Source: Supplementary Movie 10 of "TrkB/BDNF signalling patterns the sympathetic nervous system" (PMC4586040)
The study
The authors film fluorescently labelled neural crest-derived cells in living slices of chick embryo trunk. They follow the primary sympathetic ganglia, which first form beside the dorsal aorta and later relocate dorsally, and test which tissues and signals affect this relocation.

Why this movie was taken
It is one of the signalling perturbations. BDNF is a secreted neurotrophin that acts through the receptor TrkB. Here a function-blocking antibody against BDNF was added to the medium of a transverse trunk slice (about 150 µm thick, about stage HH 25). By the general methods, premigratory neural crest was electroporated with an EGFP plasmid at HH 10, so the greyscale signal should be EGFP in neural crest-derived cells. Single panel, confocal, 133 frames. The methods give one image every 5 min for 12–16 h on average; the exact timing of this file is not stated. No clock, scale bar or structure labels are visible in the frames shown, and the orientation is not marked.

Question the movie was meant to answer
How do the shape, protrusions and position of the primary sympathetic ganglion cells behave over time when BDNF is blocked?

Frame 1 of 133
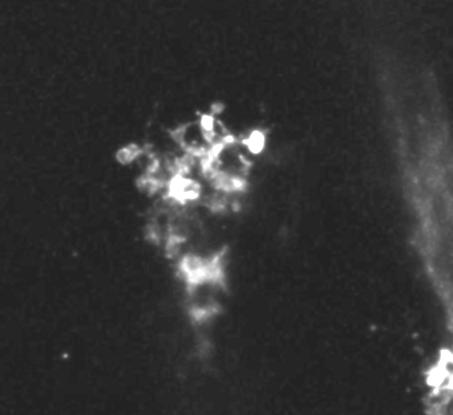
The labelled cells are sympathetic precursors and other neural crest derivatives. The crest leaves the dorsal neural tube, and some cells gather beside the dorsal aorta, where aortic BMPs drive them toward a noradrenergic neuronal fate in birds (PMC2582231). In chick these primary ganglia form by about HH 22 and undergo a second migration between about HH 23 and 28 (PMC1805739), dorsally toward the spinal nerve and ventral root. BDNF is a candidate cue: cells carrying TrkB could sense it and polarise toward its source, although one immunostaining study first detected TrkB here at HH 27 (PMC1805739), slightly later than this slice. The antibody should trap BDNF before it reaches the receptor, so the movie asks whether the cells still elongate, protrude and move together without it.

At the start, the probable primary ganglion is a loose, cohesive cluster, broad at one end and tapering to a dimmer tail. Rounded bodies sit at its edge, while other cells are angular with short processes, including one with pointed corners in the tail. The cells are therefore not uniformly rounded. Round dark gaps enclosed by EGFP probably hold unlabelled neighbours, since electroporation is mosaic. The faint fibrous band has the course and position of the ventral root in the study's labelled movies, so it is probably that nerve with crest-derived glia, and relocation should bring the ganglion closer to it. The tail then probably points ventrally. The bright cells near the band's end are another crest group of uncertain identity.

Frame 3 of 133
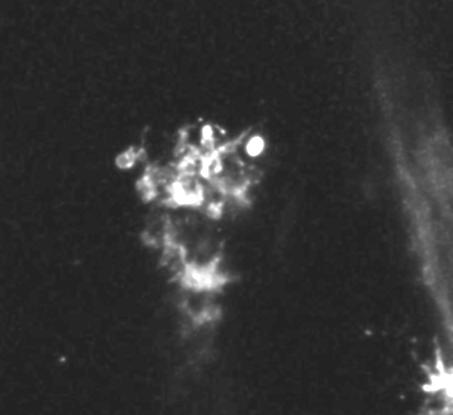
The sympathetic precursors are still remodelling their edges quickly, so with BDNF blocked the actin-based protrusive machinery is still running, at least at this early time. Over two frame intervals, probably about 10 min, the tail cell trades pointed corners for finer spikes on several sides. A slender process from the cluster core now reaches past the bright cell at the ganglion's edge, and the other outlying cell carries a thin filament. Protrusions point in several directions, which fits local exploration without a shared polarity, but the interval is too short to call that an antibody effect.

The bright edge cell does the opposite: its stubby process toward the cluster is gone and it is now a smooth oval. It may be rounding for division, losing adhesion or becoming unhealthy; later frames should decide.

The cluster, tail and separate specks all shift slightly the same way, so much of this displacement is probably slice drift; ganglion relocation cannot be claimed.

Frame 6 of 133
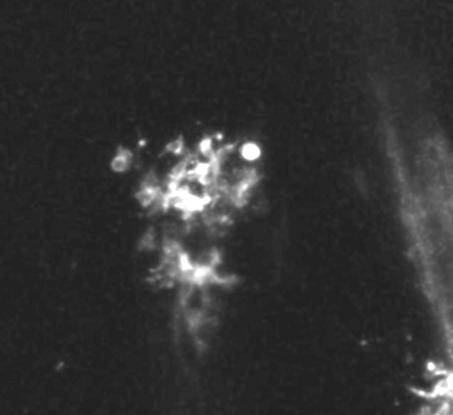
The precursors keep reshaping without settling on one axis, so early in this movie protrusion and retraction both continue in the presence of the BDNF antibody. The tail cell first draws into a compact body, then spreads into several arms: a long curved one on the side facing the fibrous band, another toward the cluster and frayed fine branches opposite. This multipolar shape suggests actin-driven exploration without a dominant leading edge, though without a control it cannot be tied to lost TrkB signalling. The slender core process shortens and now ends before the bright edge cell.

That edge cell stays smooth and becomes almost circular without dividing, leaving mitotic rounding, detachment and ill health open. The outlying cell loses its filament, and a small round body persists near its former tip, perhaps a shed fragment or retraction bulb.

The cluster shifts with the distant specks, again favouring slice drift over ganglion relocation. The separate crest group near the band also extends a new long process, so protrusive activity is not confined to the ganglion.

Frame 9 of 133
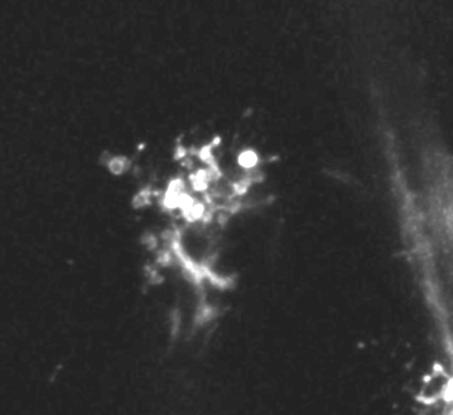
The precursors are now diverging in shape: core cells draw in and round up while the tail cell elongates. In the core, the angular, ragged mass resolves into compact, rounded bodies pressed together, probably because cortical contraction and process retraction outweigh spreading; a small focus change could sharpen these outlines. Rounding is compatible with losing a BDNF cue, but also with slice stress or a normal motility cycle.

The tail cell largely drops its multipolar form. Its arm toward the cluster lengthens along the dark gap while the arm facing the fibrous band persists, leaving a curved, nearly bipolar cell. So it can elongate and hold an axis over several frames with the antibody present, though its body barely advances. On the ganglion flank facing the band, a thin new process also appears.

The bright edge cell varies between oval and round without dividing. The crest group near the band replaces its straight process with a looped one, so its protrusions remain dynamic too. The ganglion shows no clear net relocation.

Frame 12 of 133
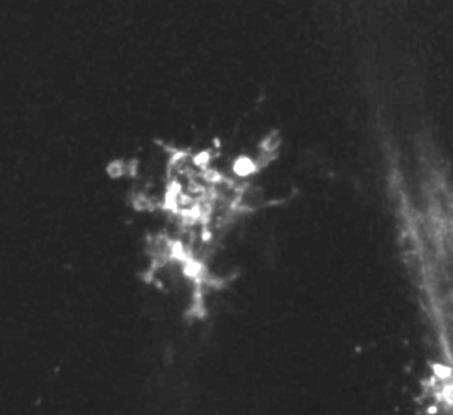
The core precursors reopen from the packed, rounded state into a lacework of thin processes around dark gaps, so the rounding noted at frame 9 was transient and looks more like part of a shape cycle than a lasting antibody effect, though focus may contribute. The ganglion's flank process keeps lengthening toward the fibrous band and ends in a slightly hooked tip. A thicker, club-ended process emerges beside the round edge cell; it briefly appears continuous with a strand from the cluster, so it probably belongs to a neighbour rather than to the still-round cell.

The tail cell loses its simple bipolar form: its shaft thickens and then gathers into two bright swellings, while the band-facing arm thins. A stalk pointing away from the cluster sharpens, with a splayed end resembling a growth cone, although it could be a contacting cell. Material may be redistributing between competing processes; division is not established. Elongation therefore continues with the antibody present, but in several directions and without clear ganglion relocation.

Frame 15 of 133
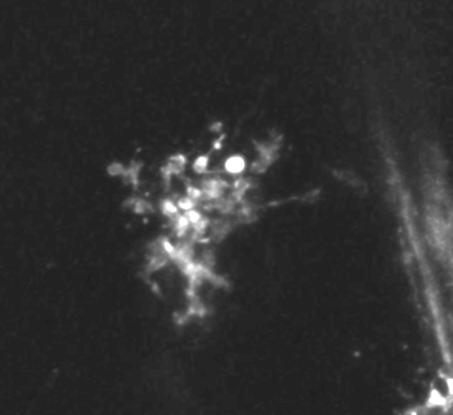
The precursors keep exploring while the core rounds up again: its lacework condenses into about four compact bodies, a second swing that supports a shape cycle over a one-way antibody effect, though focus may contribute. The flank process advances further toward the fibrous band with a thickened, growth cone-like tip, so directed outgrowth can persist for several frames with the antibody present.

The round edge cell briefly forms a point toward the cluster and shifts that way, and a thin strand then spans the gap to a neighbouring bright cell. It therefore probably retains contacts, making complete detachment less likely. The club-ended process, now frayed, separates from it, supporting a different owner. That neighbour also extends a beaded filament away from the core.

The tail cell's two swellings merge back into one branched shaft, favouring redistribution over division, and its stalk spreads into a broader foot. Ganglion relocation remains unapparent.

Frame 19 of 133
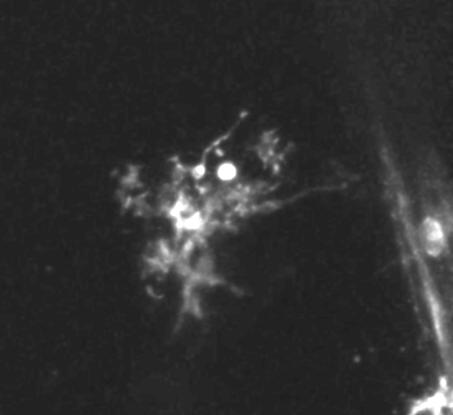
The precursors push their outer processes further while their bodies stay in place, so with the antibody present outgrowth still runs, uncoupled from ganglion relocation. The flank process lengthens steadily toward the fibrous band and reaches a faint patch lying in its path, which then spreads and dims. That patch may be another cell being contacted or part of the process's own growth cone. The neighbour of the round edge cell extends its beaded filament into a long, knob-tipped process pointing away from the core, leaving one bead aside.

The core's compact bodies spread into an angular mass, then open into lobes, continuing the shape cycle; saturated EGFP hides the cell borders, so this is not evidence of fusion. The tail cell thins its foot into a trailing filament and extends its band-facing arm.

The round edge cell neither divides nor keeps its visible strand, which weakens the case for retained contact. Beyond the band, an oval cell emerges, perhaps rounding up or moving into focus.

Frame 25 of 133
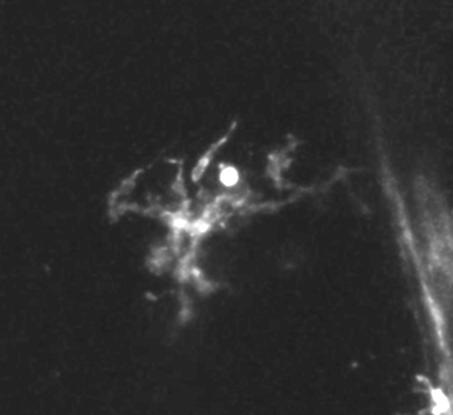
The precursors keep extending and linking processes while the ganglion core stays in place, so with the antibody present protrusion still outpaces relocation. The long flank process first swings and thickens at its tip, then forks: one fine filament almost touches the fibrous band and a second branch turns aside. This looks like growth cone branching, probably driven by local actin and microtubule entry.

The neighbour of the round edge cell stretches from a round body with a knobbed process into a spindle. Its thread to the core, visible for several frames, is gone by the last, so it may be losing its tether, although its leading tip has pulled back slightly. The core loosens into strands, one joining the outlying cell opposite the band, which now curves around a dark gap.

The tail cell withdraws its band-facing arm, showing that its earlier extension was not stable. The round edge cell still does not divide; the nearby bead now abuts it, perhaps as debris. The oval cell beyond the band fades within about three frames, by spreading or leaving focus.

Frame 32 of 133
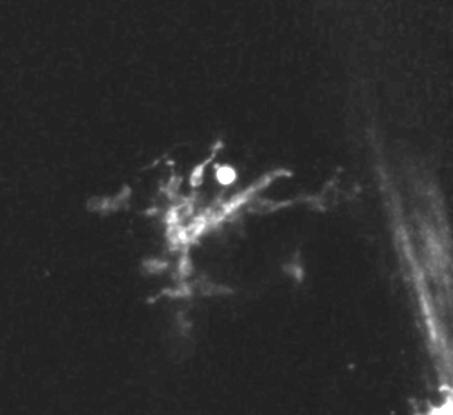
The precursors now exchange old protrusions for new ones, and one forms a strong axis. The irregular cell beside the flank process condenses into a bright knob by frame 29; a strand then links it to the core and thickens into a straight shaft with a hooked tip. Either that cell joined the core by its trailing process or a core cell extended along it. Marked elongation thus remains possible with the antibody present.

Other extensions fail. The flank process pulls its forked tip back from the fibrous band into a splayed end, so any contact was not stable. The spindle neighbour's leading process shortens and kinks, probably through actomyosin contraction or lost adhesion, leaving a teardrop body that has not migrated away. The outlying cell opposite the band loses its visible bridges to the core, one breaking into beads, and edges outward, so cohesion is loosening there.

The tail breaks into patches while sending a faint process bandward. The round cell remains undivided, and the core shows no clear relocation.

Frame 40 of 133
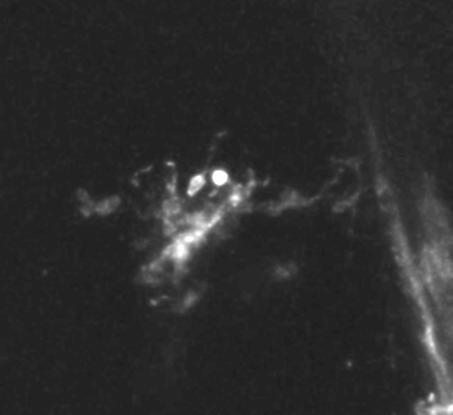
The precursors reverse some protrusions and extend others again, so polarity is still not held with the antibody present. The strong shaft loses its hooked tip by frame 35, broadens and shortens, then thins to a strand with a small fork. Meanwhile the brightest core region shifts tailward, somewhat further than the slight tissue drift, and joins the tail patches in one oblique cord. This may be a cell body sliding, or cytoplasm and EGFP redistributing; it is local, not whole-ganglion relocation.

The flank process recovers from its retraction: its branches reach close to the fibrous band again and curl, while its proximal part swells, perhaps as a soma moves into it.

The teardrop neighbour keeps its process until about frame 37, then the process thins and almost disappears as the body becomes oval. The round cell becomes about 15% narrower without dividing, making mitotic rounding less likely and ill health more plausible, though no apoptotic fragmentation is clear. Its signal is saturated, so a loss of EGFP alone could also narrow its outline.

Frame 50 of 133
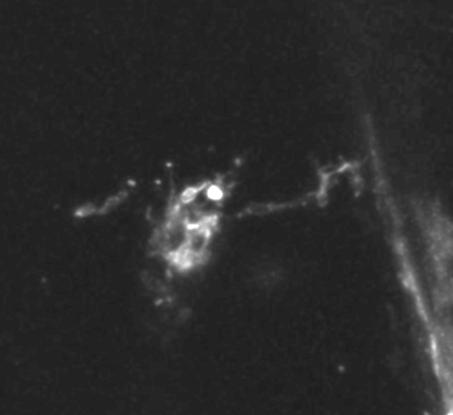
One precursor is probably moving off along its own process while the core draws together, so with the antibody present individual cells can still polarise without the ganglion following. The swelling in the flank process travels outward toward the fibrous band, against the slight drift of the specks, then flattens into a branch point by frame 50. The shaft behind it thins until its link to the core is no longer visible. This fits a soma translocating behind a branched leading process and releasing its rear, although EGFP-rich cytoplasm flowing outward is possible. The branches still reach close to the band.

The core's oblique cord briefly sharpens to a point at frame 43, then retracts, compacts and reopens around dark gaps, repeating the shape cycle. The tail patches have nearly faded, and the labelled ganglion now covers about half its starting area. EGFP in the band has not fallen alongside it, so bleaching alone is unlikely; cells have probably left the focal plane, contracted or declined. The teardrop neighbour regrows its outward process, loses it by frame 45, then forms a short strand toward the round cell. The round cell no longer shrinks. Whole-ganglion relocation is still not apparent.

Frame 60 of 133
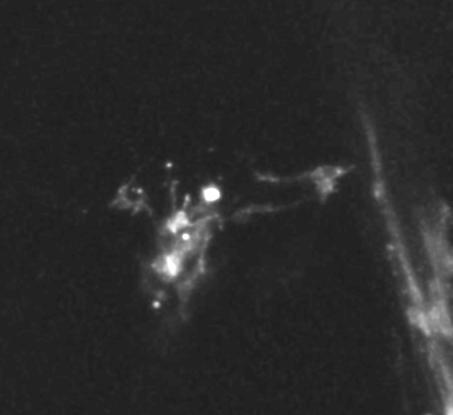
The outlying precursors now lose or reverse their polarity: two draw back toward the core while a third, near the fibrous band, turns multipolar. In that cell the branches gather into a compact angular body, which strengthens the case that a soma moved along the flank process. By frame 55 a second process grows back toward the core, beside the old shaft, which thins next to the body. The soma advances little further, so the cell has probably set up a competing rear-facing front, as expected if no external cue stabilises one leading edge. Without a control, this cannot be assigned to BDNF loss.

The outlying cell opposite the band withdraws its outer end, branches and shifts coreward, so the loosening noted at frame 32 is not progressive. The former teardrop neighbour loses its strand to the round cell and merges visually with the core by about frame 58.

The core narrows, and small bright spheres persist there and in the tail, possibly cell fragments. The round cell remains undivided, and the ganglion still shows no clear relocation.

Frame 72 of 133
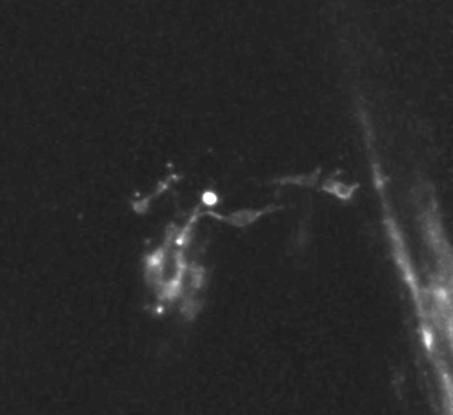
The precursors elongate and change partners again with the antibody present, but the ganglion does not follow. A core cell draws out a thick shaft toward the round edge cell by frame 66. The shaft then thins to a strand that appears continuous with the old flank shaft by frame 72, through contact or overlap. That shaft now carries a spindle-shaped swelling and loses its visible link to the cell near the fibrous band. It may therefore be a second bipolar cell, rather than simply the rear process I took it for at frames 50 and 60.

The band-side cell passes through a many-armed shape, then shifts closer to the band. A dark gap separates its curved body from a rearward piece, so these may be two overlapping cells; division is not established. Opposite, the outlying cell edges coreward and forms a beaded bar toward the tip of a core process whose base fades.

The core dims and opens into strands, its brightest upper part shifting tailward, probably by local rearrangement or a focus change. The round cell remains undivided.

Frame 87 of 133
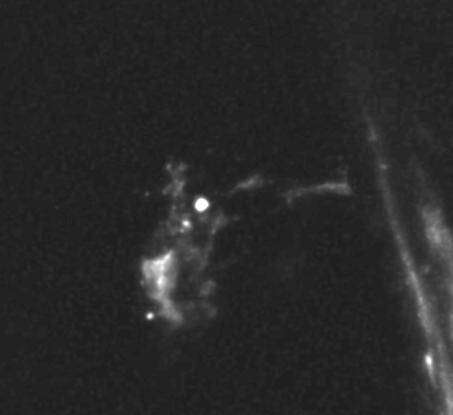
The precursors are converging on the core rather than dispersing, so individual cells can still polarise and reposition with the antibody present, but not along a shared direction. The flank spindle rounds up by frame 75, spreads into a fan, then shortens coreward and dims; by frame 87 an angular patch at the core's edge may be that cell rejoining, though it could have left focus. The outlying cell opposite the band first compacts, then re-establishes a strand to the core by frame 85.

Beside the band, the two pieces now separate clearly, supporting two overlapping cells. The front one sends a fine filament close to the band at frame 77, rounds up, then stretches into a bar. The rear one thins to a thread and slides coreward well beyond the slice drift, probably by soma translocation.

The core loses its shaft toward the round cell, passes through packed lobes, and gathers its EGFP signal into an angular mass on the side away from the band. The ganglion still shows no clear relocation.

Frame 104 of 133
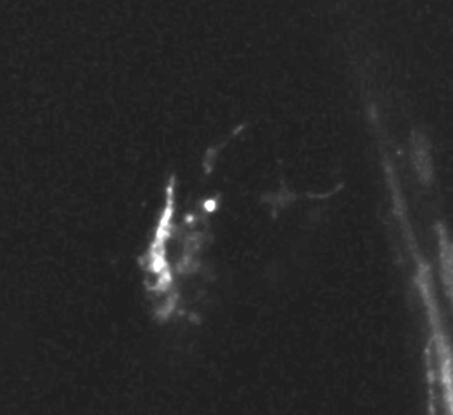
One core precursor now polarises strongly, so a long, directed process can still be built with the antibody present. The angular mass breaks into lobes and by frame 93 resolves into a spindle-shaped body with a thin, hooked shaft pointing away from the tail. The shaft shortens into a swollen stub by frame 95, then regrows straight. By frame 104 it is thick and tapered while the body is less compact, so cytoplasm, and perhaps the soma, is probably moving into it.

The outlying cell forms a forked leading process, bends back toward the core, then separates and moves outward well beyond slice drift, so the convergence I described at frame 87 was not sustained. The band-side cell contracts and moves coreward, then becomes multipolar and sends a curved filament back toward the band. Its former rear neighbour fades beside the round cell by frame 93, by thinning or leaving focus. The round cell remains undivided, and the ganglion as a whole still shows no clear relocation.

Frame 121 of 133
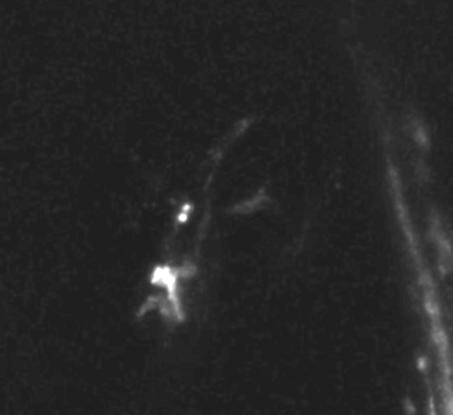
The core precursors abandon the long shaft and contract toward the tail, so polarity again fails to become lasting advance with the antibody present. The shaft shortens into an angular body by frame 107, supporting cytoplasm or a soma entering it. This body extends an arm that meets the bead by frame 108 and reaches the round cell by frame 110, sprouts short spikes in several directions, then sinks back. The core compacts by frame 118 and opens into a bright, three-armed mass near the tail. Actomyosin contraction probably dominates, though cells leaving focus could add to the shrinkage.

A fainter process grows from the core's flank past the round cell from frame 113, and by frame 121 appears continuous with the outlying cell, through contact or overlap. The band-side cell drops its band-facing filament, reaches coreward, then shortens.

The round cell narrows abruptly around frames 103–106, before the arm reaches it. By frame 111 it is probably the body left beside the core, with the bead now beyond it, although they pass so closely that their identities could be exchanged. Both existed before this, so division is unlikely; decline or debris is more plausible, although dimming of a saturated signal would also look like shrinkage. The core ends clearly tailward of its frame 109 position while the band barely moves, so slice drift does not explain this retreat.

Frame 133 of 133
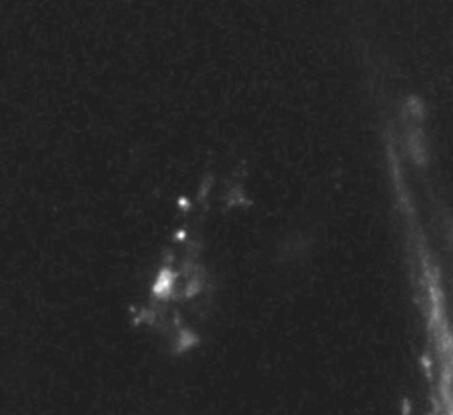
The core precursors now come apart instead of advancing together, ending the movie without coherent ganglion relocation. The compact three-armed mass stretches into a dumbbell by frame 127. Its linking strand thins, leaving a rounded body in the core and an angular one displaced tailward, beyond slice drift. These are probably two cells losing contact, though division is not excluded; the side arm ends as a dim, frayed patch with small spots, perhaps early fragmentation.

The flank process loses its apparent link to the outlying cell by frame 125, so that contact or overlap was brief, and shortens into a dim body. The outlying cell retreats coreward, while the band-side cell becomes short-armed and faint. The round cell and bead move apart, confirming that their pairing was temporary.

Across the movie, the precursors can protrude and elongate with BDNF blocked, but rarely sustain one polarity, and the labelled core ends about a quarter farther from the probable ventral root than it began. In the study's unperturbed slices, processes also form in many directions and collapse, but rear cells then draw up behind a front held toward the ventral root. The difference fits a lost directional or stabilising cue. With no paired control slice, slice decline and focus remain alternatives; bleaching alone fits poorly, because the band dims much less than the ganglion.

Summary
Neural crest-derived precursors gather beside the dorsal aorta as the primary sympathetic ganglion, then normally relocate dorsally toward the ventral root. A cell moves by building an actin-rich protrusion, stabilising one front and pulling its body after it; BDNF acting on TrkB is a candidate for choosing that front. Here BDNF is blocked. Assuming 5 min per frame, the movie lasts about 11 h. The fibrous band matches the ventral root in the study's labelled movies, so it is probably the normal target.

The cluster begins loose and cohesive (frame 1), and within about an hour its precursors switch between packed, lacy and multipolar shapes (frames 6–15). Outgrowth peaks at about 1–4 h: a flank process nears the band (frames 12–25), a strong shaft forms (frame 32), and a soma probably follows the flank process (frame 50). By then the tail has faded and the labelled area has halved. From about 5 h, outlying cells reverse, reorient or rejoin the core (frames 60–87). A last long shaft (frame 104, about 8.5 h) collapses by frame 121. The ganglion ends sparse, dim and partly separated (frame 133).

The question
The movie answers this partly. With BDNF blocked, the precursors still protrude and elongate (frames 12, 32, 72, 104), so protrusion does not stop and the cells are not simply rounded. Fronts are usually short-lived and point in different directions, and rounding recurs, becoming prominent late (frames 60, 121, 133). Such restlessness is not itself the defect: in the study's unperturbed slices, precursors also protrude in many directions, collapse, leave and return. There, however, rear cells draw up behind a front held toward the ventral root. Here single cells move but the ganglion does not follow. Tissue drift accounts for its tailward shift up to about frame 50, but not for the later retreat, which leaves the labelled core about a quarter farther from the band.

This fits lost direction or stabilisation more than lost motility. Cause is not established: there is no paired control slice, orientation is inferred, and antibody block is unverified. One study first detects TrkB in these cells at HH 27 (PMC1805739), slightly later than this slice. Focus or slice decline could explain the lost signal; bleaching alone fits poorly, because the ganglion loses most of its EGFP while the band loses much less.

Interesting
First, the cell near the band approaches but does not visibly settle there, and retreats (frames 25–121). If the band is the ventral root, a precursor can still reach toward the normal target, so another cue may act or the block may be incomplete. In mouse, motor-nerve ablation mispositions sympathoblasts derived from nerve-associated precursors (PMC11329663), so nerves can matter in other ways. Confidence is low to moderate. Staining for axons and TrkB, then filming with the nerve ablated in antibody, would test this.

Second, the core repeatedly packs and reopens (frames 9–15, 43–50, 104–121). This could be a contractility cycle independent of BDNF. I am fairly sure of the shape changes, less of their cause. Compare their period in control and antibody slices with membrane and myosin reporters, adding a ROCK inhibitor.

Third, the round cell probably persists for the whole movie without dividing, while it appears to shrink and labelled material dwindles around it (frames 1, 32, 72, 133). Because its signal is saturated, dimming could mimic much of that shrinkage. Slow death is a guess, and lost BDNF support is a weak explanation: in culture, BDNF alone did not keep HH 29/30 sympathetic cells alive, whereas NGF with NT-3 did (PMC1805739). A live caspase reporter with unsaturated imaging, in control-antibody and added-BDNF slices, would distinguish death from dimming or focus loss.

